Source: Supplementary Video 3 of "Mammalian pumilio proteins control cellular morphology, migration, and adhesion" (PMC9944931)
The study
The authors use human T-REx-293 cells (a HEK293 line) lacking both RNA-binding proteins PUM1 and PUM2, and compare them with wild-type cells and with knockout cells given back PUM1 or PUM2, examining growth, cell shape, movement and adhesion.

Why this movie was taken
It is one of five time-lapse movies (wild type, double knockout, and double knockout stably expressing GFP, PUM1 or PUM2). This one shows PUM1/PUM2 double knockout cells stably expressing GFP, the control for transfection and drug selection in the rescue experiment. Cells were plated in a 6-well plate 24 h before imaging, with no added matrix described. Images are greyscale phase contrast (Biostation CT, 10× objective); GFP fluorescence is not shown and there is no other marker. Single panel, one field, 15 min between frames for 72 h (288 frames). No clock or scale bar is visible in the frames supplied; the pixel size is not given.

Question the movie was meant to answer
How do these cells move, what happens when they meet other cells, and how do they occupy the growth surface over time?

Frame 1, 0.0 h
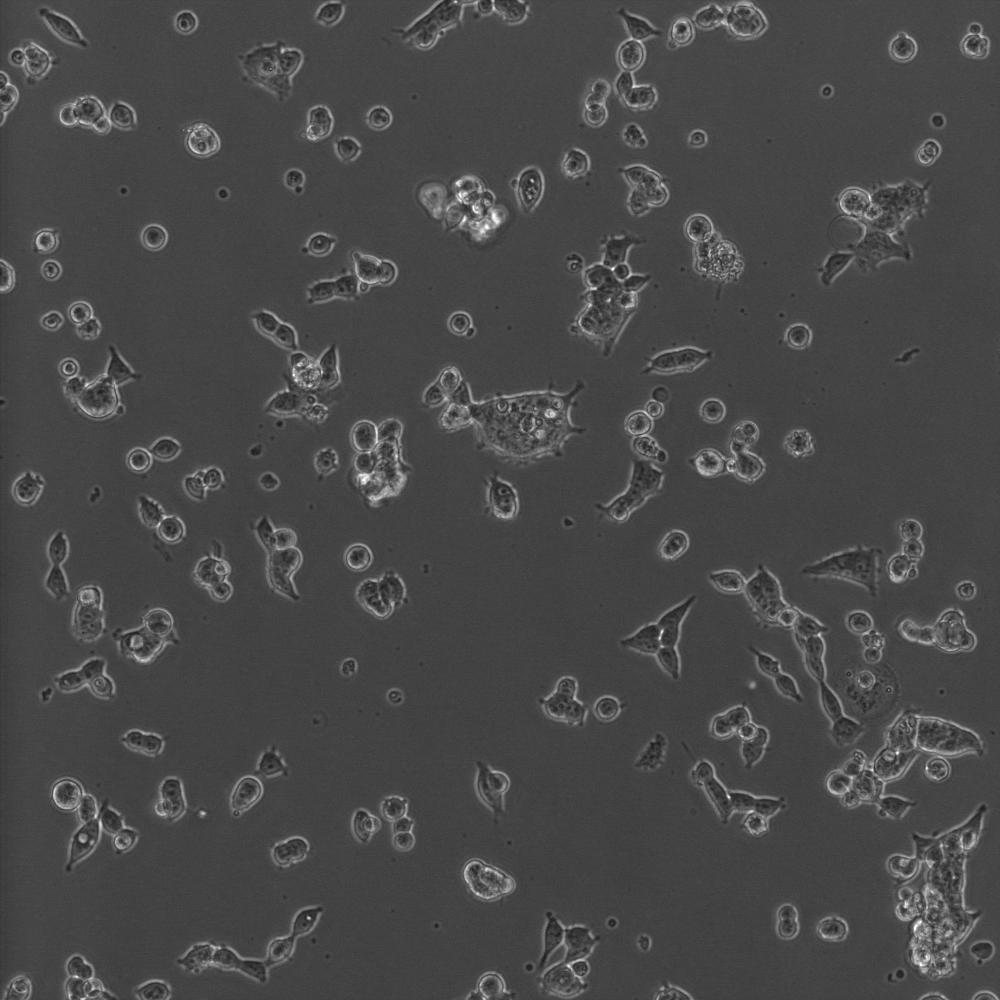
These human embryonic kidney-derived cells grow attached to plastic, where integrin adhesions anchor them, actin drives protrusion, and cadherin-type junctions hold neighbours together. Both PUM1 and PUM2 are missing. In other work these proteins bind a short sequence in the 3′ untranslated regions of many mRNAs and recruit deadenylases, which lowers the output of those messages. GFP cannot replace that function, so any behaviour here should reflect the knockout plus the selection procedure. The experiment asks whether such cells spread, migrate, stick to each other and fill the free surface as they multiply.

A day after plating, the population is sparse and only partly spread. Many cells remain rounded and ringed by a bright phase halo, so they are thick and probably weakly attached, though some could be in mitosis or dying. Others have flattened into spindles or triangles with pointed ends, evidence of adhesion and polarity. Many already sit in pairs, short chains and small clumps; a still frame cannot tell whether these are sisters that stayed together, cells that met, or incompletely separated clumps from plating. One exceptionally large, vacuolated, spiky-edged cell is well spread, possibly polyploid, while bright granular clusters probably include dying cells. Most of the surface is still unoccupied.

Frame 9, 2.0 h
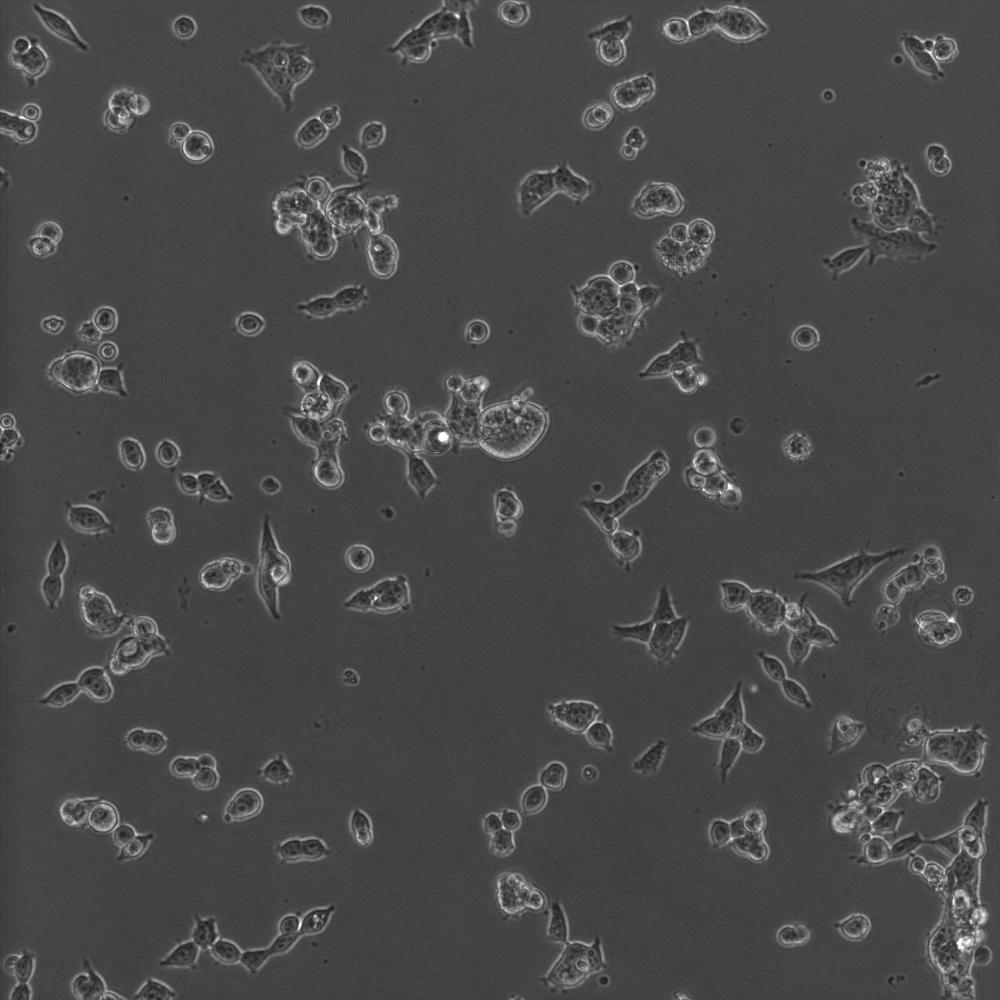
The cells are remodelling their adhesions quickly and gathering into groups, with little net occupation of the surface so far. Two separate cells in the upper middle come side by side by about 1 h and are joined by 1.8 h, and they stay joined at 2 h, so some groups form by collision rather than only from sisters staying together. Cadherin-type adhesion probably holds them, although two hours is too short to call it stable.

A loose clump left of the giant cell spreads and bridges to that cell's small neighbours. Meanwhile the giant cell withdraws its spikes, the longest between 1.8 and 2 h, and becomes smooth and thick-edged. Actomyosin contraction with adhesion release would explain this; mitotic entry is possible, but no division is seen.

Another bright clump shifts abruptly between 0.3 and 0.8 h, then partly flattens among other cells. It probably drifted and resettled rather than crawled, so I was too quick to read such brightness as death. Elsewhere a chain shortens into a cluster, while some cells lengthen their processes.

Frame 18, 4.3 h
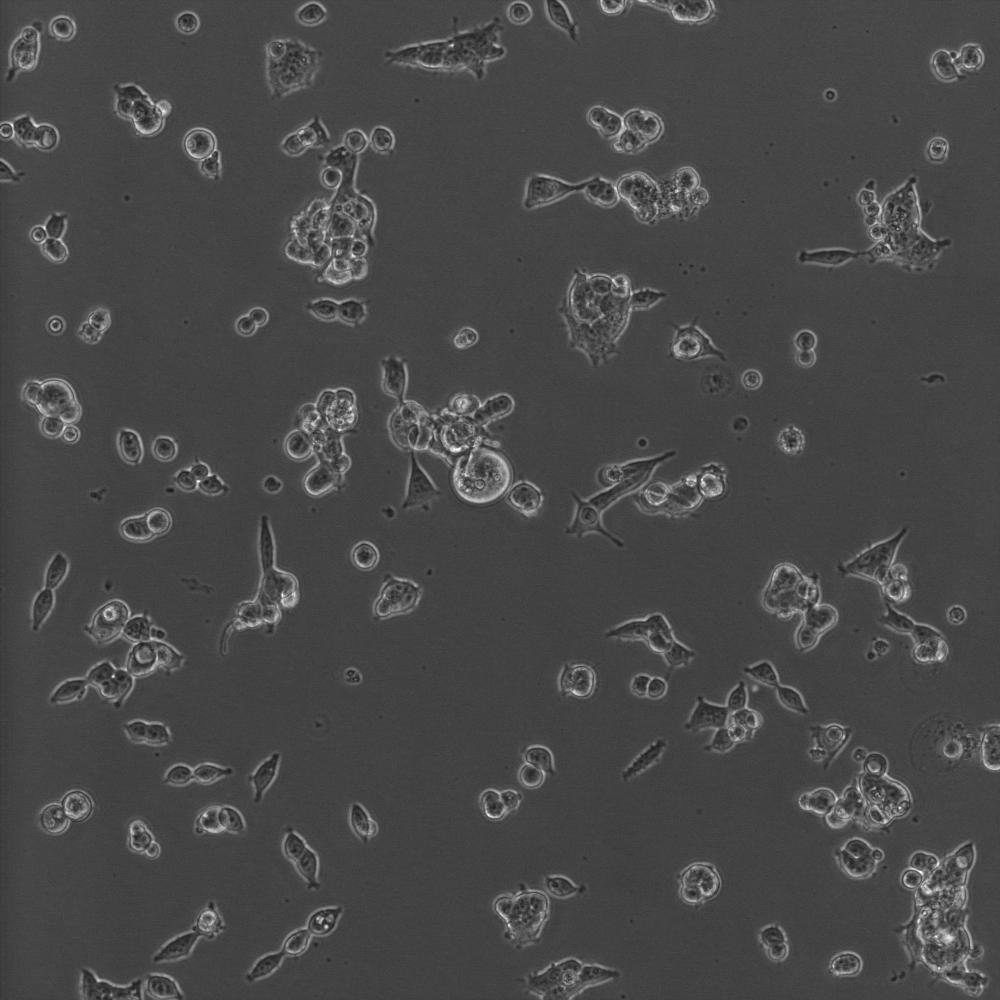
Collision, contraction and division are now all building groups, yet contacts can still fail. In the upper middle, one cell fuses its outline with a granular clump between 2.8 and 3.0 h; a nearby pair then reaches that clump by about 4.3 h, its own junction drawn into a thin neck. That neck suggests adhesion bearing traction. By contrast, the long chain near the lower edge parts in two between 3.0 and 3.5 h, so pulling can overcome these contacts.

The large upper-left group gathers its loose arms into a compact mass, probably through actomyosin contraction, whereas the clump above and right of the giant cell spreads broadly by 3 h, then partly retracts. At least two isolated round cells become equal doublets around 4 h, most likely by division, so some pairs are sisters.

The giant cell has been nearly spherical since 2.5 h without dividing. A prolonged mitosis remains possible, but simple rounding from weakened adhesion fits equally well.

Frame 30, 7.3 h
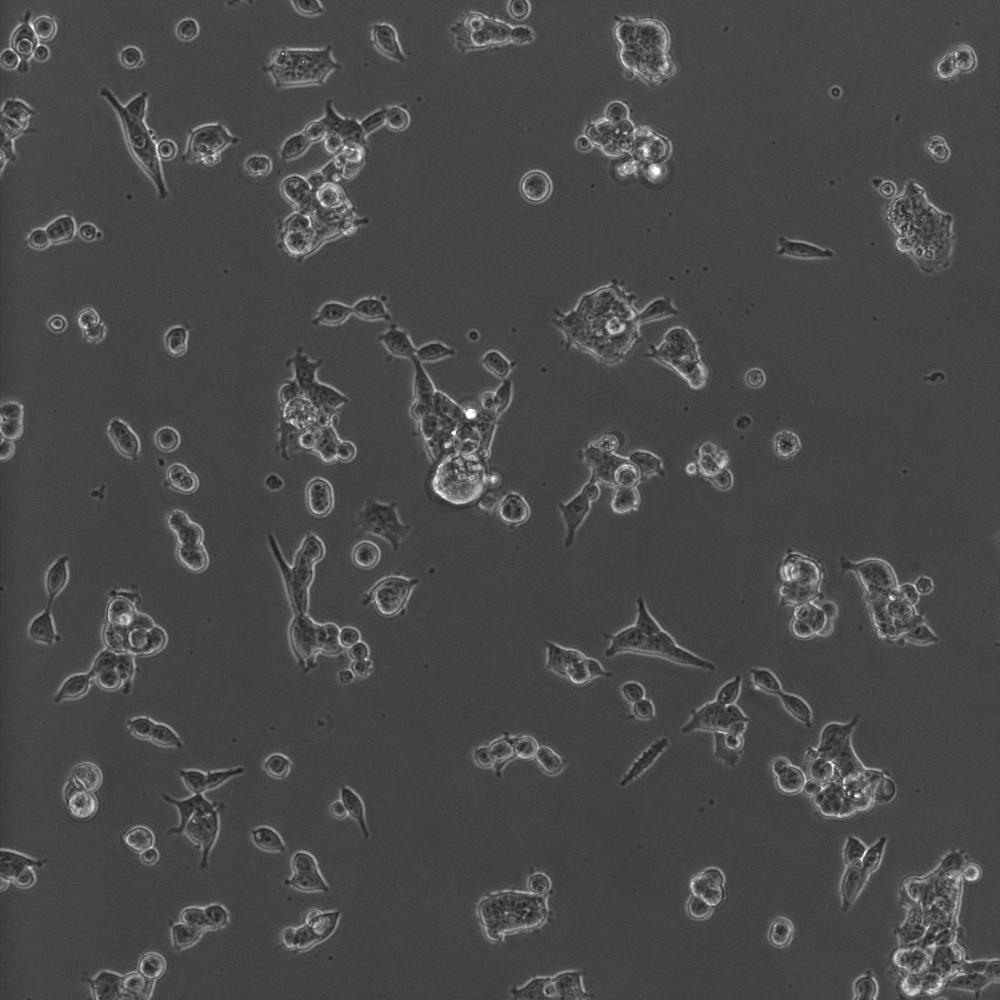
The groups are now exchanging members: contacts form readily, but many do not last. In the upper middle, the stretched neck gives way by 5.3 h. Its outer cell rounds up in place while its partner is drawn into the granular clump, which joins the neighbouring cluster by 7.3 h. Beside the giant cell, a triangular cell breaks its tether by 5.8 h and stays spread alone. To the right, a spindle-and-star group merges with a clump by about 5 h, then sheds a small bright remnant by 6.3 h. Contractile pull probably competes with modest cell–cell and substrate adhesion, with either able to fail first.

The large upper-left group puts out flat arms again, so its earlier compaction was reversible. The giant cell becomes lumpy near 6.3 h, then largely re-rounds without dividing; blebbing or failed mitotic exit are possible. The newly rounded cell has not divided after two hours either. Most of the surface remains empty.

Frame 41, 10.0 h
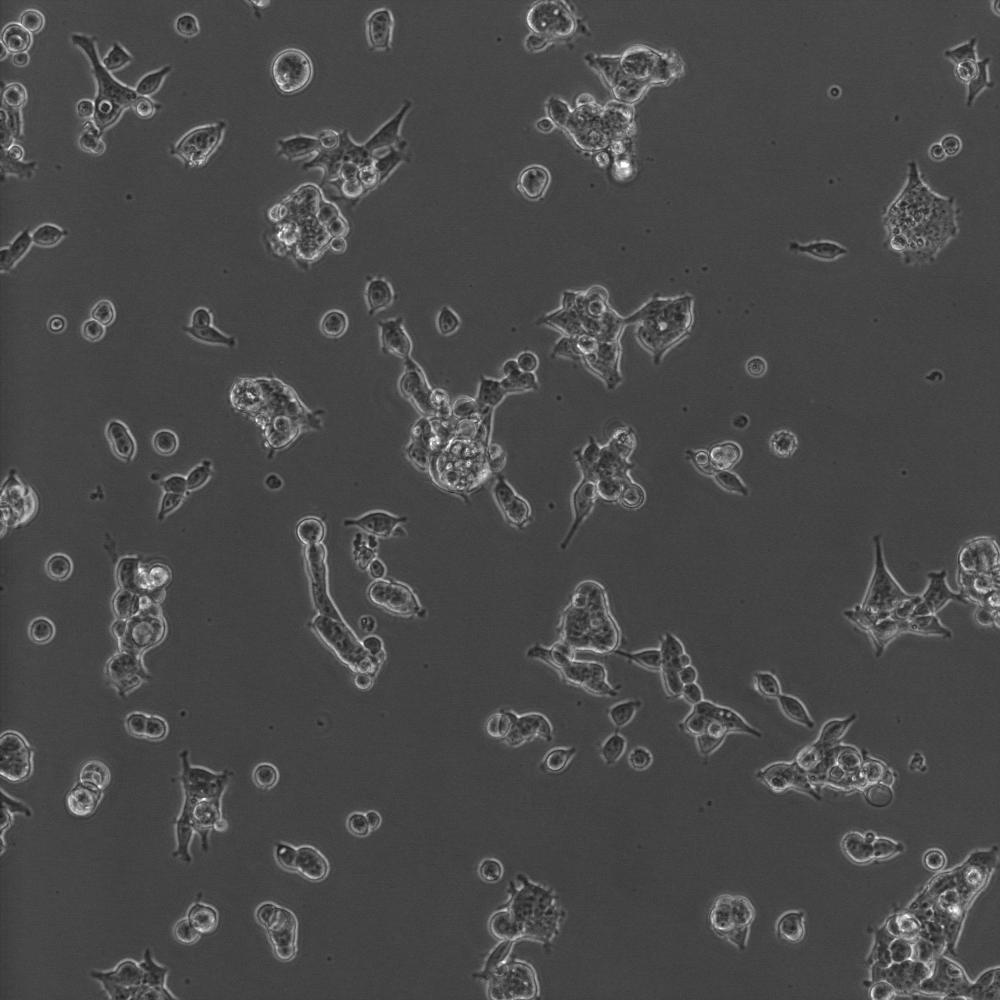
The groups are growing mainly by merging, while several cells that drop out of pairs round up, probably to enter mitosis. The two upper-right clumps meet by about 9 h and remain joined; the broad clump right of the giant cell gains a link to its neighbour by 8.3 h; and a three-cell chain joins the left-hand group. One compact right-hand clump apparently relocates far leftward between 9 and 9.5 h, too fast for crawling, then settles against a chain: drift also feeds these collisions.

The single cell that rounded by 5.3 h stays spherical for about four hours, cleaves into three similar lobes at 9.3 h, and is one lumpy cell again at 9.5 h. A prolonged mitosis with three-way cleavage, whose furrows then regressed, fits best. In other cultured cells, three-way divisions followed by fusion leave multinucleated cells (PMC4891019).

Mitotic entry therefore competes with lost tension as the reason other cells round. The pair above the giant cell parts by 9 h and one member becomes a smooth sphere, as do both members of a necked pair near the left edge. A large, flat upper-left cell also rounds by 9 h. The giant cell stays undivided, visibly vacuolated and increasingly enclosed by its neighbours.

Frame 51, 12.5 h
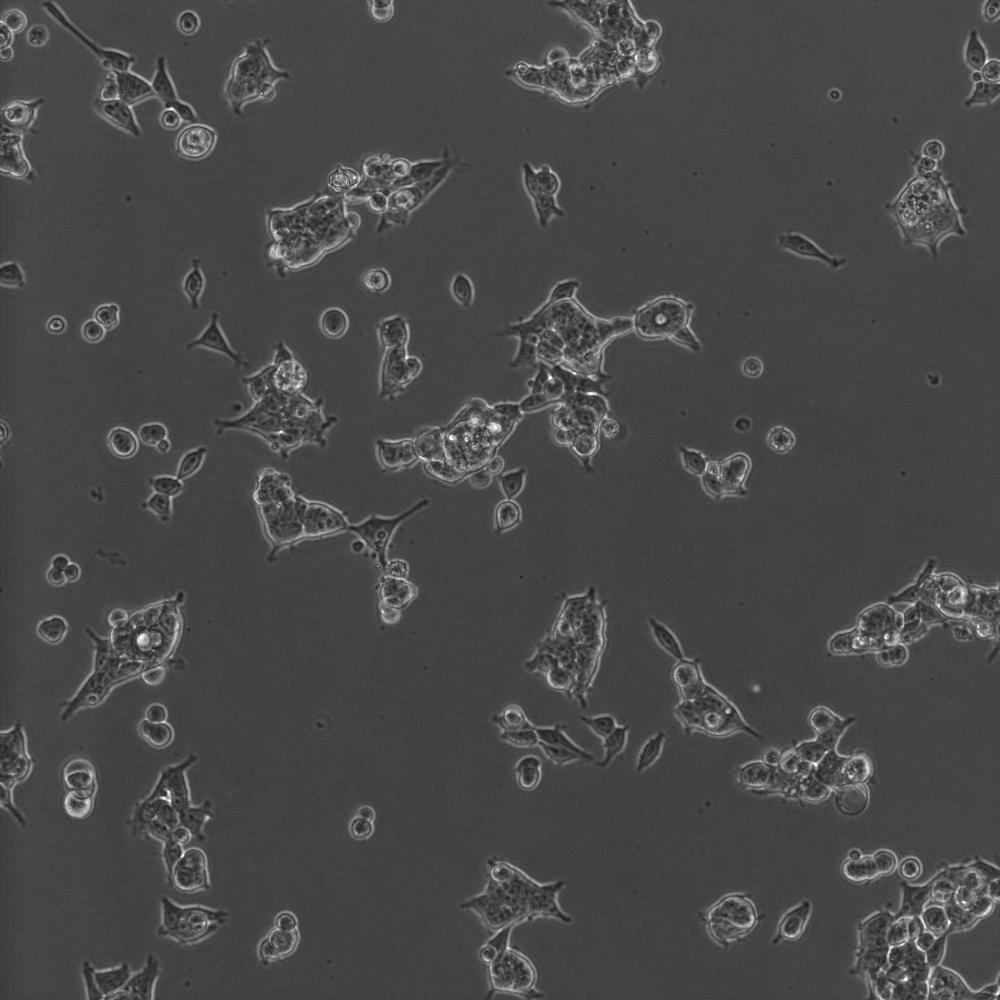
Neighbouring groups are linking into larger assemblies, while the cells that rounded earlier are leaving mitosis, several of them without splitting. The giant cell's right-hand arm reaches a clump by 12.0 h, and by 12.5 h that clump also touches the broad star-shaped group above it, connecting all three. On the giant cell's opposite side the chain snaps between 10.8 and 11.3 h. The two large upper-left groups touch by about 11.8 h and stay in contact. The long chain below collapses within half an hour, then links to a spread triangular cell; fast actomyosin recoil is a likely cause.

Both round cells near the left edge, probably sisters, cleave into three lobes, at 11.8 and 12.0 h, after roughly three hours as spheres. The first draws back into one lumpy cell within 15 min; the second is still three-lobed at 12.5 h. The large upper-left cell becomes lobed at 11.5 h, then spreads as one broad, spiky cell, so it probably also failed to divide. The earlier three-lobed cell regains pointed ends as a single, probably multinucleated cell. By contrast, a cell above the giant cell rounds at 11.3 h and gives an equal pair at 12.0 h, a normal division.

Rounding without division also occurs: a small cell goes from triangular to round (11.3 h) and back by 11.8 h, which fits weak, quickly renewed substrate adhesion.

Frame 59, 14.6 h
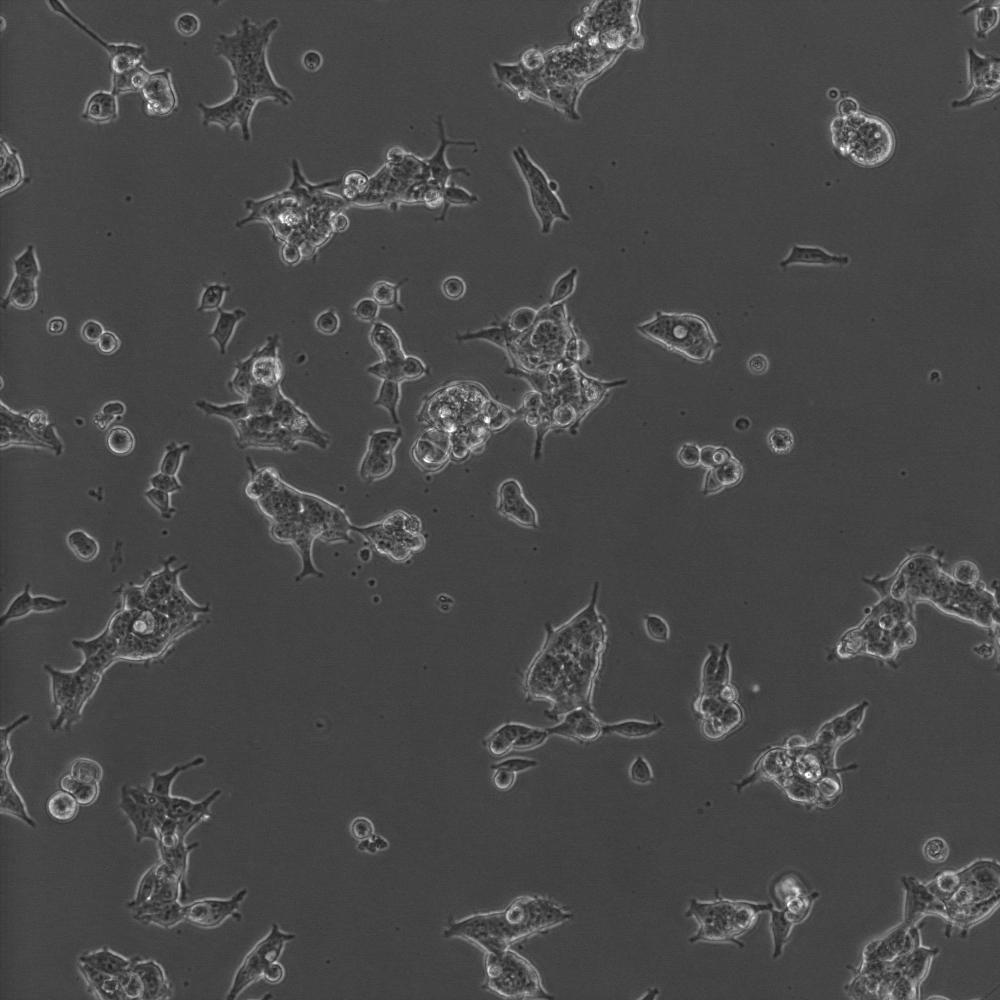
Tension is now breaking the newest assemblies while division supplies fresh single cells. The arm tying the broad star-shaped group to its right-hand neighbour parts between 12.8 and 13.3 h. At about the same time the giant cell's cluster rounds up and drops its left-hand cell, yet keeps a narrow link to the clump on its right. That clump draws closer to the star-shaped group, so contacts under the same pull do not fail equally.

A round cell above the giant cell becomes an equal doublet by 12.8 h, most likely a division. The presumed daughters part by 14.3 h, one settling beside another cell, so sisters need not stay together.

Spreading remains reversible. The triangular cell tethered to the lower group retracts its long arm and balls up with its bright companions between 13.8 and 14.3 h, and the spiky upper-right clump also rounds by 14.6 h, probably through actomyosin contraction as adhesions release. The upper-left spiky group instead flattens into a broad sheet.

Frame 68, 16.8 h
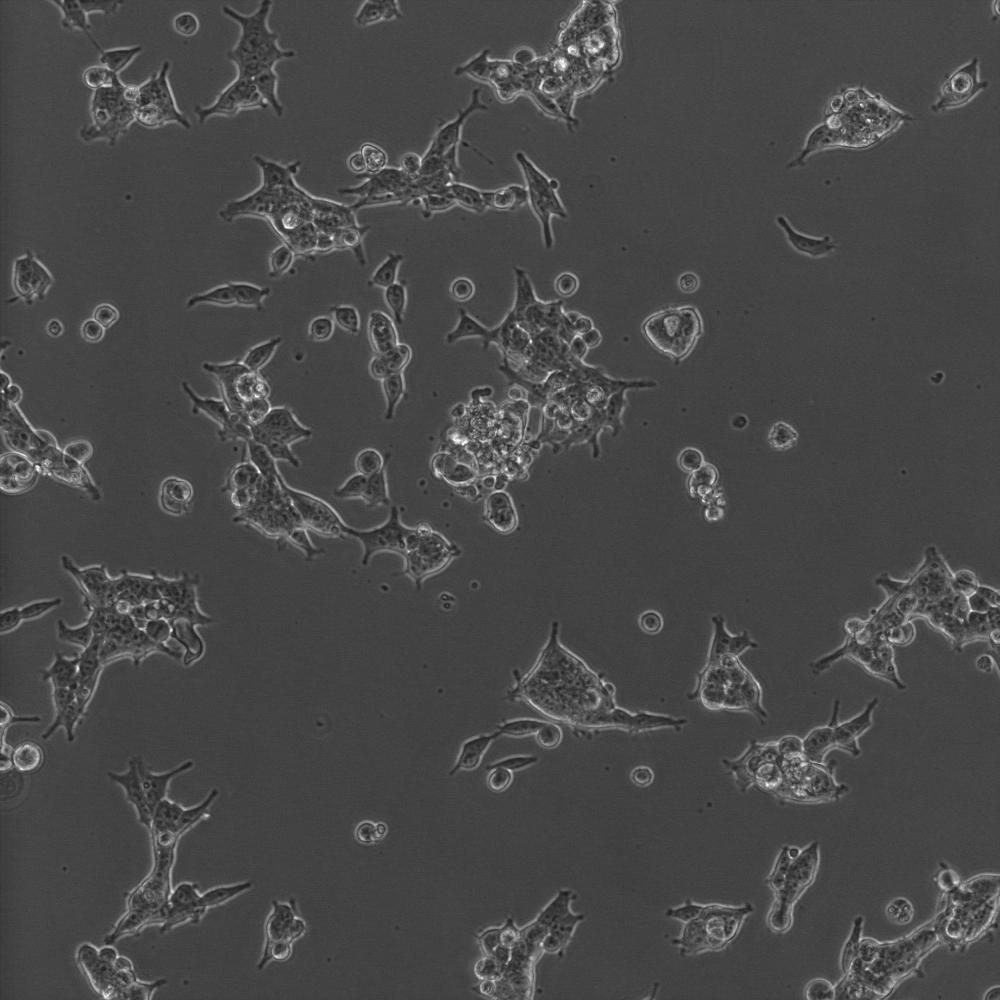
Cell death probably now joins contraction as a cause of group remodelling. The giant cell's compact, vacuolated cluster keeps a largely smooth outline until about 16.1 h, then by 16.6 h breaks into a granular mass of small spheres. Blebbing as the cortex separates from the membrane fits apoptosis of the giant cell and perhaps some neighbours; without a death marker, violent reversible blebbing remains possible. A small clump farther right also sheds granular fragments by 16.8 h.

Elsewhere, adhesion is renewed. The balled-up cells tethered to the lower left-hand group flatten again by 16.1 h, while that group's other end joins the group above it, making one long chain. The rounded upper-right clump likewise sends out opposing arms, so its earlier rounding was reversible.

The two upper-left groups draw apart to a thin link by 16.6 h as a round cell is displaced from their junction; the right-hand group extends to a nearby spindle cell. Near the bottom, another tether breaks by 16.1 h. Cells thus still trade contacts, leaving most of the surface empty.

